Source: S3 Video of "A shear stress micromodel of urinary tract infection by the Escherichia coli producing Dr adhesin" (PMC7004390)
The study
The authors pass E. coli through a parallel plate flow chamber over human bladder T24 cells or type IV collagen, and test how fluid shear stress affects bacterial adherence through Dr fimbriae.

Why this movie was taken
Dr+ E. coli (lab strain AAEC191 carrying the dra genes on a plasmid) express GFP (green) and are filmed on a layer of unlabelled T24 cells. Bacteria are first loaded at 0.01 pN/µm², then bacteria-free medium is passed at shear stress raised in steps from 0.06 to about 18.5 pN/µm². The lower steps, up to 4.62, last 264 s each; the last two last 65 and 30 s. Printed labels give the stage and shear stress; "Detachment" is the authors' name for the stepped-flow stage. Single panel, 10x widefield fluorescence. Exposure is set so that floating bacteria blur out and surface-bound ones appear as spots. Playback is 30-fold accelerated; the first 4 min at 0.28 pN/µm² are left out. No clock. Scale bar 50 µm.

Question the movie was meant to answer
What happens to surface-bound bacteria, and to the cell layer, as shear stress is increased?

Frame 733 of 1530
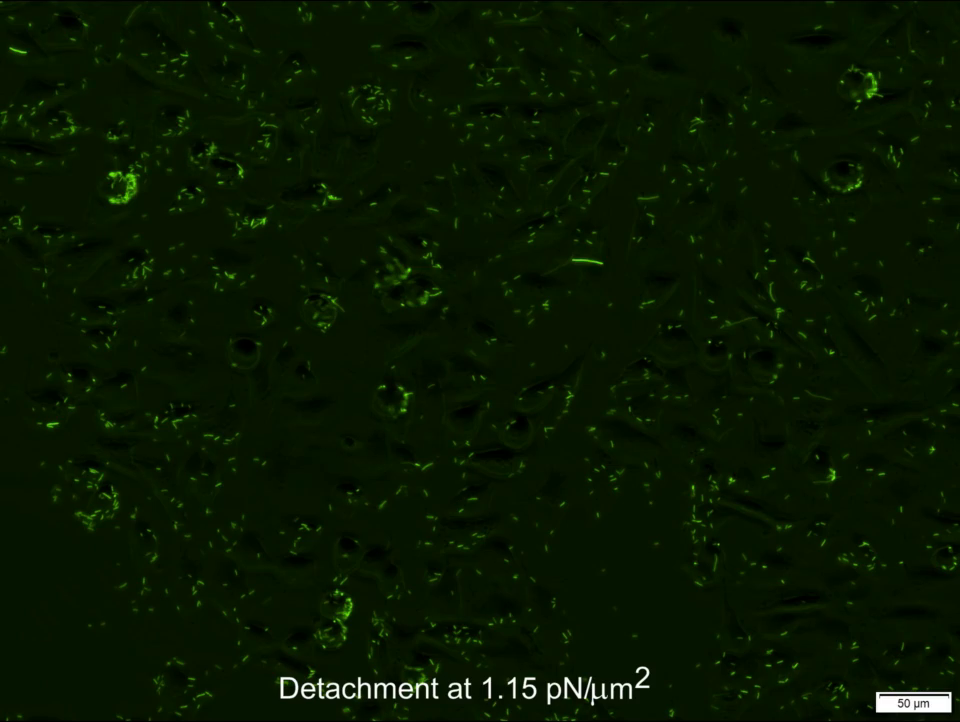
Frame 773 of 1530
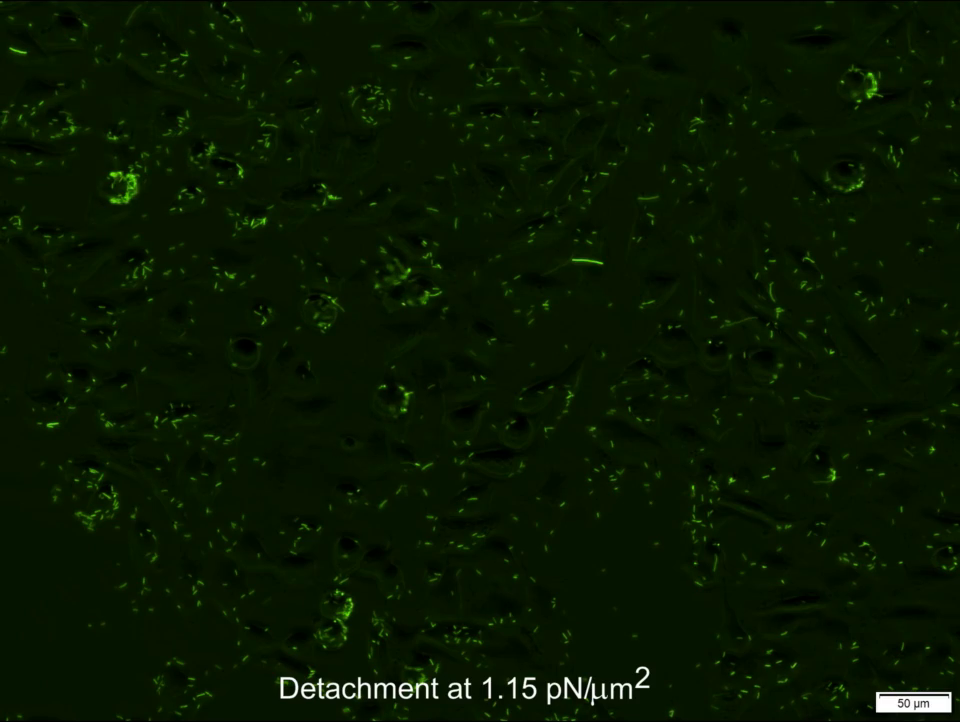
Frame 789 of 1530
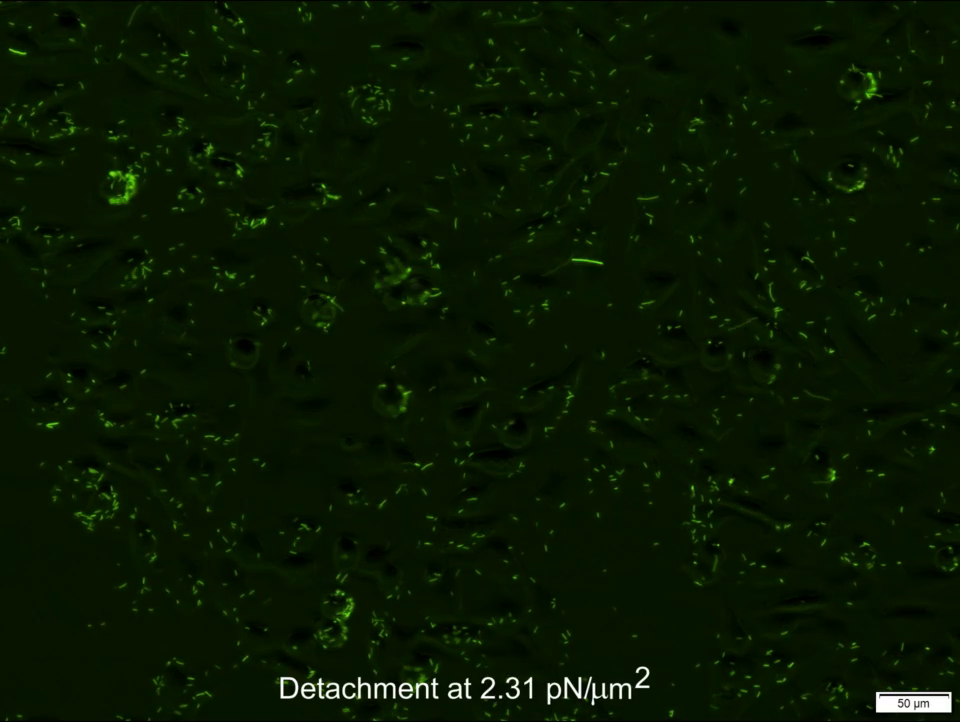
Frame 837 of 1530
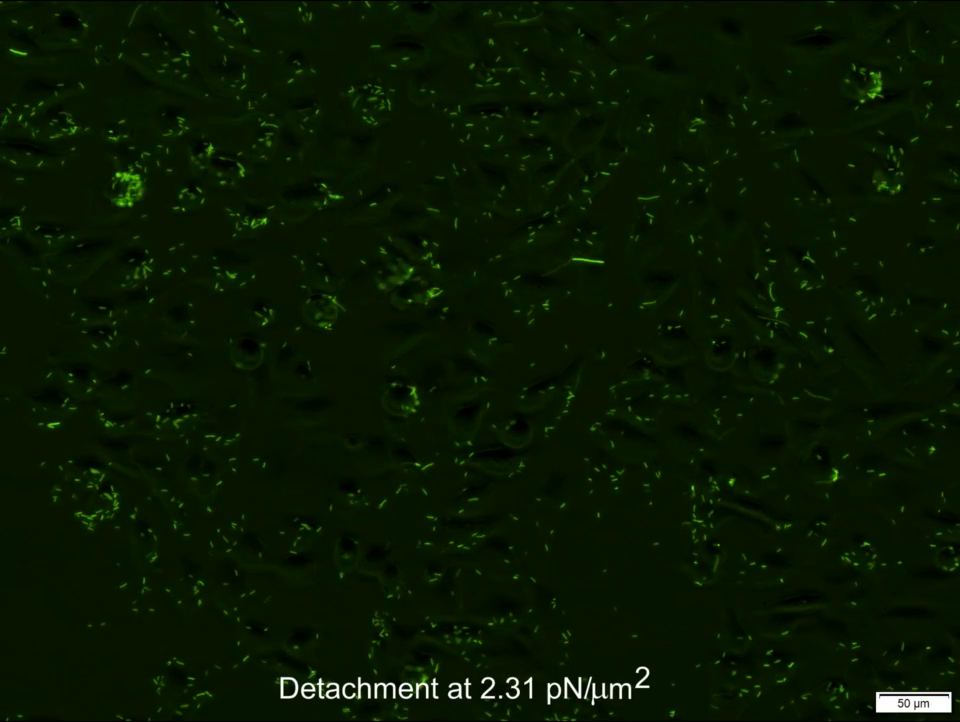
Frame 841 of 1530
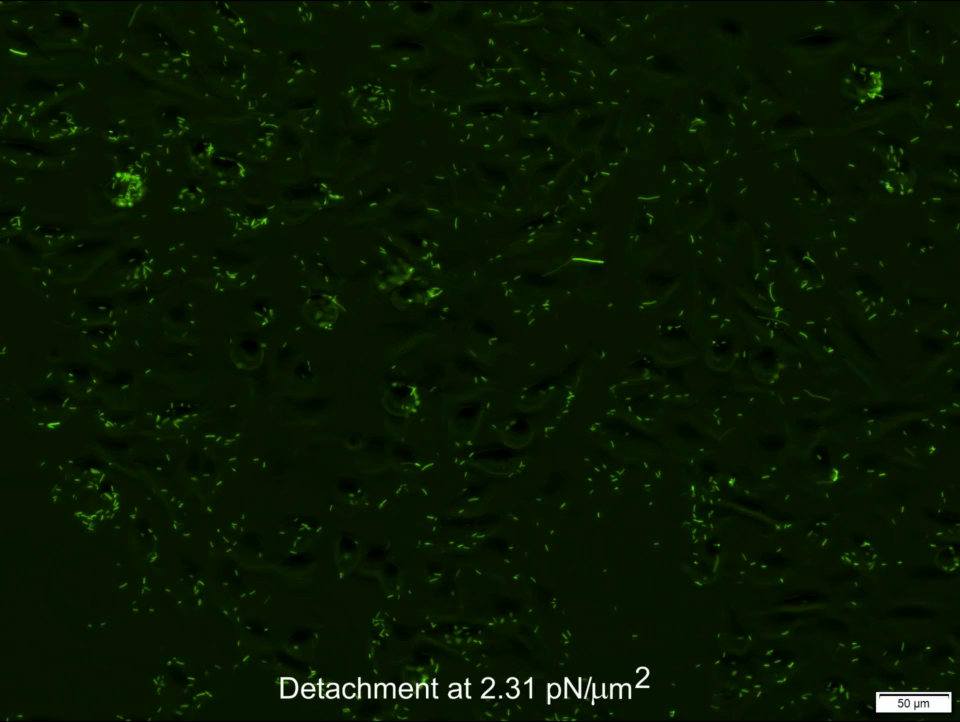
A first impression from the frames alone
Host anchorage fails before the Dr bonds: a coated pair accelerates under constant shear, then leaves with its bacteria. Seen: after fading creep at 0.28-1.15, the pair moves roughly 20 µm at rising speed at 2.31 and is gone by 837, while rods on neighbouring flat cells stay. Established: under steady load, losing bonds overloads those that remain. Inference: the switch from decelerating to accelerating motion marks the start of runaway peeling, so the weakest link is host to substrate. This would shed bacteria as host-borne clusters rather than as single cells. Whether infection promotes the loss is unknown.

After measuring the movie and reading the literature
Bacteria-coated cell pair creeps, speeds up, leaves
In one recording, a pair of rounded bladder cells coated with bacteria slid downstream faster and faster for about 45 seconds at a constant labelled flow and then disappeared with most of its bacteria, as did one other rounded cell, while five other tracked objects slowed down and stayed through that window.

Two of seven tracked rounded objects, a pair of bladder cells coated with fimbriated E. coli and one single cell, sped up and left at the 2.31 step. Five slowed down over the same frames. The cause was not tested: the underside is unseen, there is no flow record or effluent, and no uninfected layer run through these steps.

The pair crept and slowed three- to fourfold in each of three weaker steps (for example 1.8 to 0.4 µm/min at 1.15). At 2.31 its speed rose from about 0.2 to 0.8 µm/s over some 45 seconds. It moved 19.7 µm and was gone between frames 835 and 838. Meanwhile 51 of 53 bacterial spots around it stayed. Spots in its track fell from 26 to 8, most of those in an older patch, but at least one rod stayed where its trailing edge had been.

An anchor that stretches and then fails fits this. The pair jumped back at step changes and slid almost without turning, unlike the rolling the authors describe. The speed steps could be a few tethers breaking or smooth peeling.

Which link failed is open. In S11 one Dr-minus cell without visible bacteria crawls, speeds up and leaves at lower shear, so a bacterial coat may not be needed; but that clip starts mid-run and a flow change is not excluded. Against host anchorage, the Dr-coated cell in that same movie stays and rolls, as the authors' bacterial glue predicts. Rods staying on flat cells do not settle it, since a tall cell feels far more drag. Nor is acceleration a rule: cell A later vanished within three frames at 9.23, with a bacterial clump near its site, and many flat-cell bacteria were lost or shifted at the highest flows.

The outcome is published. Citing this movie, the paper says cells detach fully at 2.31 or 4.62 with their bacteria, and that losses at the two highest flows are of coated host cells; Figs 2D and 7H and S2 Fig fit this. I found no displacement trace in what I read. Creep and detachment under stepped shear are known for tethered T. cruzi, and slowing-then-accelerating failure for gels. What is left as new is one curve shape in two objects: a new case of a known kind.

Caution: at the nominal 4.62 step the remaining tracked rounded cells drift upstream, so that labelled shear is doubtful. Decisive tests: uninfected layers through the same steps, and labelled host membrane.

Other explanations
1. Rising pump flow: 5 of 7 objects slow down in the same frames. 0.03. 2. Failure of Dr-DAF bonds in a bacterial layer under the cell (the authors' glue): not excluded. For: S11 Dr-coated cell held and rolling where the Dr-minus cell leaves; rods left behind. Against: the pair slides instead of rolling, few bacteria left, one uncoated cell behaves alike. 0.4. 3. Higher drag as the cell rounds up or lifts, anchors unchanged: height unseen. 0.15 as a contributor. 4. Collision with the downstream bacterial patch: speed doubles at about 811, before overlap at about 826; may shape the last frames. 5. Drift, focus, splice or compression: static patch, stable sharpness and frame-by-frame motion speak against it. 6. Rolling-shedding: not seen for the pair, rotation within 5 degrees and no stripe; C shows up to 10 degrees with falling correlation, so rolling of C is not excluded.

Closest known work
Nearest: PMC7004390 (source, passages and figures opened): same movie, shear and outcome; lacks the speed trace and blames a bacterial glue. Left as new: only the slow-then-fast displacement curve of 2 objects. PMC10032539 (passages opened): T. cruzi under stepped shear in the same units; nanotubules extend fast, creep and recover, and most parasites detach at higher shear. Same stretch and creep; differs in organism and visible tethers. PMC10933735 (passages opened): model and cited gel experiments with slowing, a minimum rate, then acceleration to failure under constant stress; same curve shape, not cells. PMC11592243 (passages opened): Dictyostelium round up, lose contact and detach under stepped shear; no acceleration trace in passages read. PMC4928115 (abstract only): neutrophil tether break gives a forward jump. PMC10117878 (passages opened): pathogenic E. coli on renal cells; bacterial adhesion only.

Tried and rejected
Pump-flow rise, drift, focus and keyframe artefacts. Rolling of the pair. Large loss of single bacteria at 2.31. A first tracker with a 5 px search clipped the recoil at 787; repeated with 14 px for the pair and A. The claim that every cell accelerates before leaving: rejected, 5 of 7 slow down at 2.31 and A later leaves with no acceleration resolved. Side finding: when the label goes from 2.31 to 4.62, A, B, D, E and F move back upstream (A -2.7 µm over 1042-1276), the opposite of a doubled load; the shear delivered there is doubtful, active contraction is not excluded, and Fig 2D's black trace is nearly flat there.

